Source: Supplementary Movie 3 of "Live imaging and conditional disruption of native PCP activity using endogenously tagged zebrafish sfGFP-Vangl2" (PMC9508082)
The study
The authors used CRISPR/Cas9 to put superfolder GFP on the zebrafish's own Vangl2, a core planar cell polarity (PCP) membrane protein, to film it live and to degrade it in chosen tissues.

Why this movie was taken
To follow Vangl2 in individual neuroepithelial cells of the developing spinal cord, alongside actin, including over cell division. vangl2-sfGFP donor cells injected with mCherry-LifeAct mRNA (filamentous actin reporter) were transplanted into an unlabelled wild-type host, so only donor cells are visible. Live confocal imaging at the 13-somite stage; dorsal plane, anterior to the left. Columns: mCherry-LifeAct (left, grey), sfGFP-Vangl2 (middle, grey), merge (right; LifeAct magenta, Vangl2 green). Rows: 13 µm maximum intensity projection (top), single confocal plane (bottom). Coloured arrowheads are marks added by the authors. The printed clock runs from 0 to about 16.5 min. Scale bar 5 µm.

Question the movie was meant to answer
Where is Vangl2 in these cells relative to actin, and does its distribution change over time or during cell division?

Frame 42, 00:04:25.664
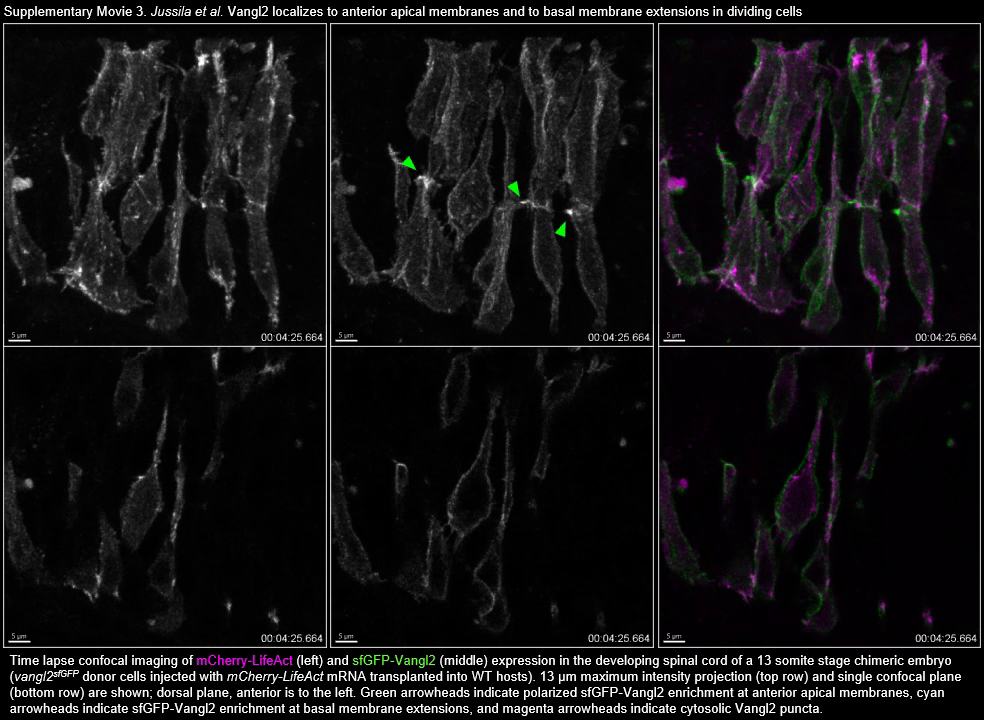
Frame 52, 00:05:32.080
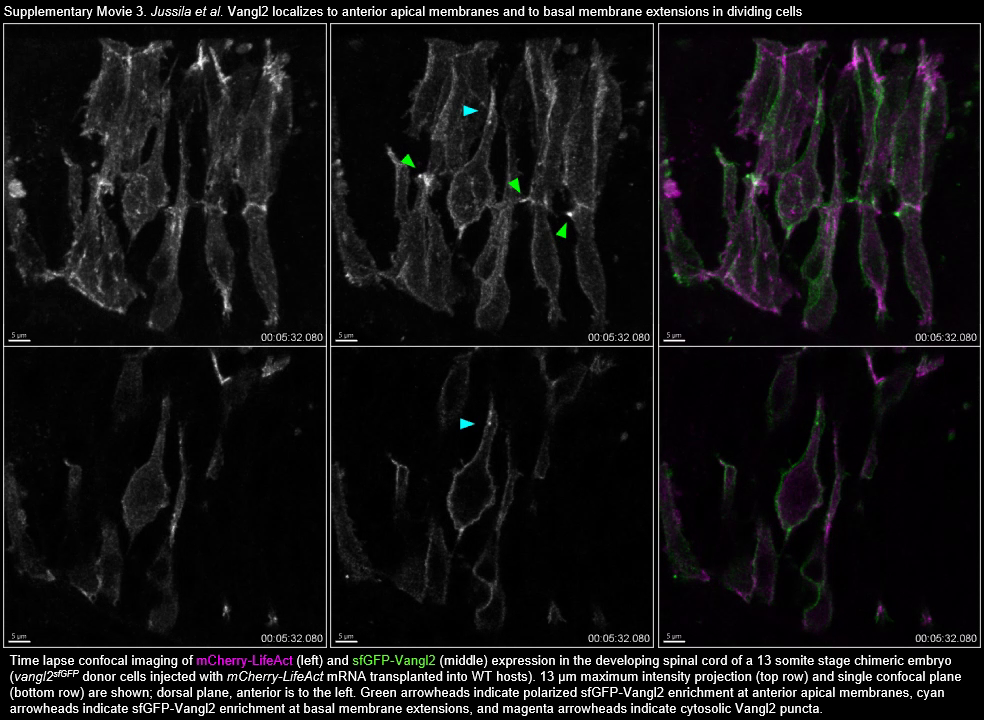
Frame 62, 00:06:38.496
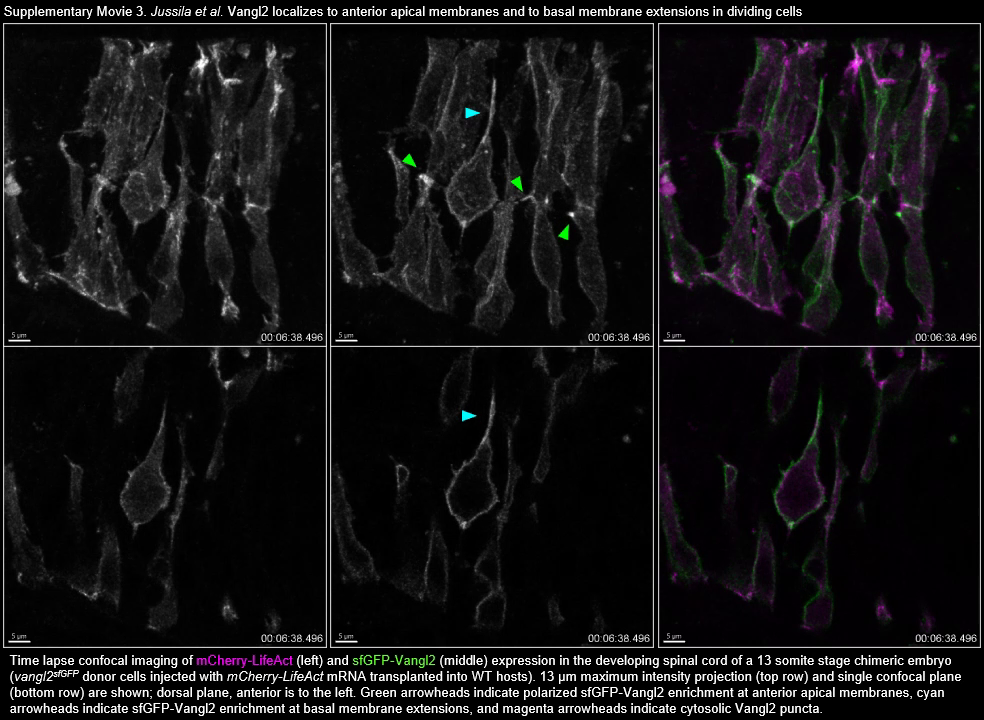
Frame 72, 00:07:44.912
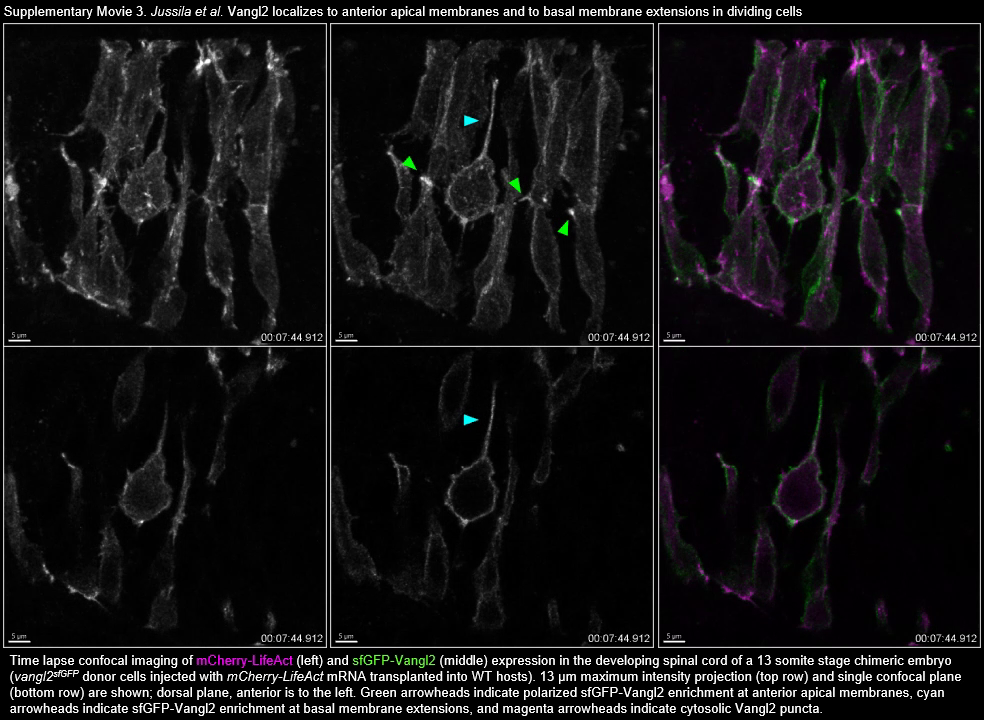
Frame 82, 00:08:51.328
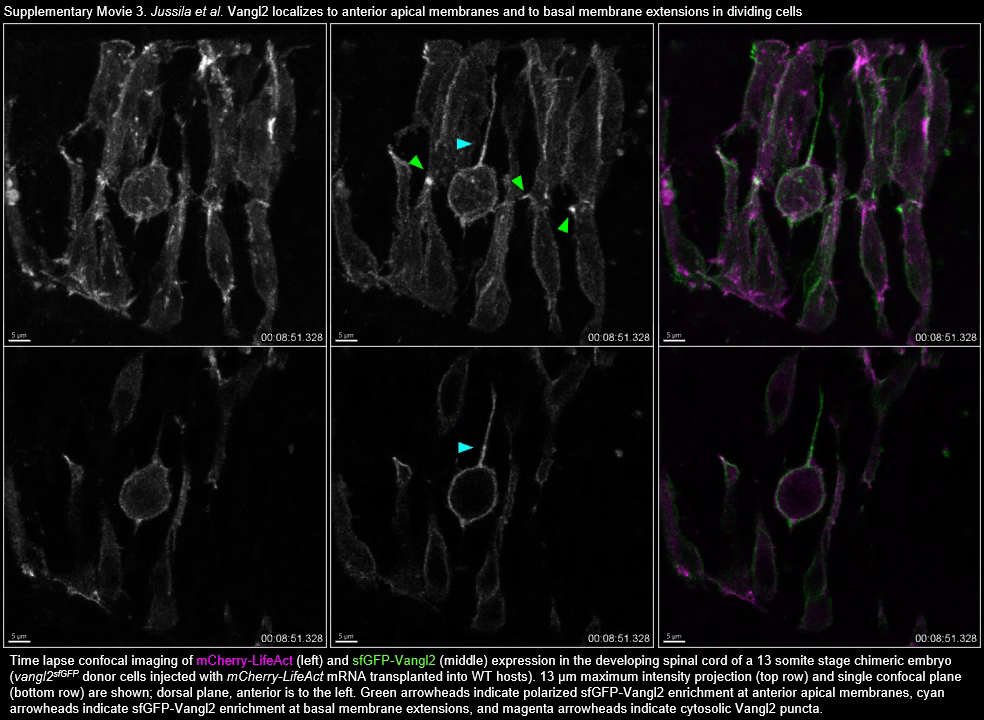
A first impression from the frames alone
A thread kept through mitosis may mark where the second daughter builds its process. Fine Vangl2-positive strands at this pole are visible by 4:26, reduce to a point with a thread during rounding, and remain at furrowing. At 16:28 the daughter at this end shows a broad-based Vangl2-rich tip on its far pole, the pole that carried the thread. It is known that crossing daughters in the neural keel extend toward their own side. The inference is that this daughter does not make a process from scratch but re-inflates or follows a retained tether, a form of shape memory through mitosis. The tip is seen in one stack and the thread looks shorter then, so retraction is a serious alternative.

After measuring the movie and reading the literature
Thread kept through division; its role is untested
In three of three filmed divisions of young zebrafish spinal-cord cells, the end facing the other side of the embryo shrank to a fine membrane thread that was still there when the cell split, but in none was the film long enough to show the daughter building its new process from it.

The test that matters could not be run: none of the three filmed divisions lasts long enough to show a daughter growing its process from the thread, and nothing was cut or blocked. The observation stands; the memory interpretation is undecided.

A cell near the midline of the zebrafish neural rod holds its own side by a basal process and reaches towards the other side with its opposite end. During rounding this far end narrows from a taper to strands and then to one thread. The thread is well above background, visible in a single plane, and holds its angle on the mother for five stacks. The lower daughter still carries it after the split. About two minutes later a wide-based tip stands at the same angle, 94-98 degrees, while the division axis points to 109-112. This is one cell and one stack.

Two more divisions in Movie 4 also keep a thread until the split, so retention is 3 of 3. A pointed pole follows in 2 of 3, and in one of those it had been pointed throughout. In the third the daughter stays round with a long thread.

Several measurements speak against re-use. In the main cell the thread shortens in each of the last three stacks, from 6.3 to 4.4 to 3.6 µm, which is what retraction would do. Before that it lengthened from 2.7 to 6.7 µm during mitosis, so it behaves partly like a live filopodium. Only the base widened, and the Movie 4 cells show no steady gain in signal. For outgrowth there is the rise in Vangl2 signal beside the main daughter after the split and Movie 2, where one daughter does extend from this pole. It does so behind a broad, ruffling, actin-rich front, which looks like fresh growth. Because thread, process and tissue axis nearly coincide, a tissue-wide cue would give the same direction.

The source paper already reports Vangl2-bearing projections maintained during division, and Figs 2 and 3 and Supplementary Fig. 3 show no division. Crossing daughters are known to extend from this pole, cultured daughters respread along retraction fibres, and human neuroepithelial cells withdraw and regrow the process, often elsewhere.

What is left as new is modest: the crossing-side pole keeps a thread through division in three cells. Whether the daughter uses it needs 20-30 more minutes of film and a cut made at metaphase.

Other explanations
1. Retraction: the tip is the collapsing remnant. For: length falls over three stacks, 32.7, 22.7, 18.5 px; distal link to the neighbour gone at 153; in the 12-somite Movie 4 cell the traceable strand drops to 6-10 px by 134-148. Against: signal next to the daughter rises and the base widens from 136 to 153. Probability 0.45, now slightly ahead of outgrowth.
2. Tissue side-to-side axis sets the direction, strand only lies on it. For: all these structures run nearly across the embryo. The movies cannot separate it; in the Movie 4 cells axis and thread differ by only about 0-10 deg. Probability that it alone explains direction 0.5 (not exclusive of the others).
3. A filopodium that renews itself, not a kept strand. For: it lengthens from 2.7 to 6.7 µm during mitosis and other filopodia appear at 106-127. Against: same angle in five consecutive stacks. Probability 0.15.
4. Artefact. Against: seen in single plane and projection, many stacks. Probability 0.03 for the thread; the tip rests on one stack.

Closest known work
Nearest: PMC2791883 (opened), zebrafish review: the own-side daughter may keep a thin process throughout the crossing division, and the crossing daughter's pole then stretches to the far side. Same division and same pole; the passages read mention no thread on the crossing daughter.
PMC7614879 (opened): in cultured cells retraction fibres are a memory of shape and daughters respread along them. Same idea, on a flat substrate.
PMC5290330 (opened): human neuroepithelial cells withdraw the process in 40/40 mitoses and regrow it with growth cones, often elsewhere, and the authors argue against inflation; radial-glia-like cells keep a thinned fibre. Speaks against re-inflation.
PMC5994761 (opened): cells protrude past the midline before the jaggy rod stage; no division thread in the passages read.
PMC9508082 (source, opened): retained projections.
Left as new: only that a thread is kept on the crossing-daughter side in 3 of 3 cells, with a tip on it in 1.

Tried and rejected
Frames within one stack are repeats, so long runs such as 133-142 are one observation. Tip as actin-poor: dropped, channels appear offset in time. Consistent thickening as proof of growth: dropped, since only the base widened and Movie 4 boxed signal showed no trend (11-somite 13761, 10318, 12335; 12-somite 9810, 9963, 8890, 11025). Angular width in the 11-somite cell 4 px out went 18, 34, 20 deg, no lasting cone. First length traces merged with neighbours or were cut at y=262; replaced by a check, whose Movie 4 traces are noisy (for example 81 px at frame 140). Angle on mother (104-108 deg) and daughter (94-98 deg) differ because the circle centres differ; the claim of 'within 2 deg' applies to the daughter only. Literature searches found no paper on this thread, in open titles and abstracts only.

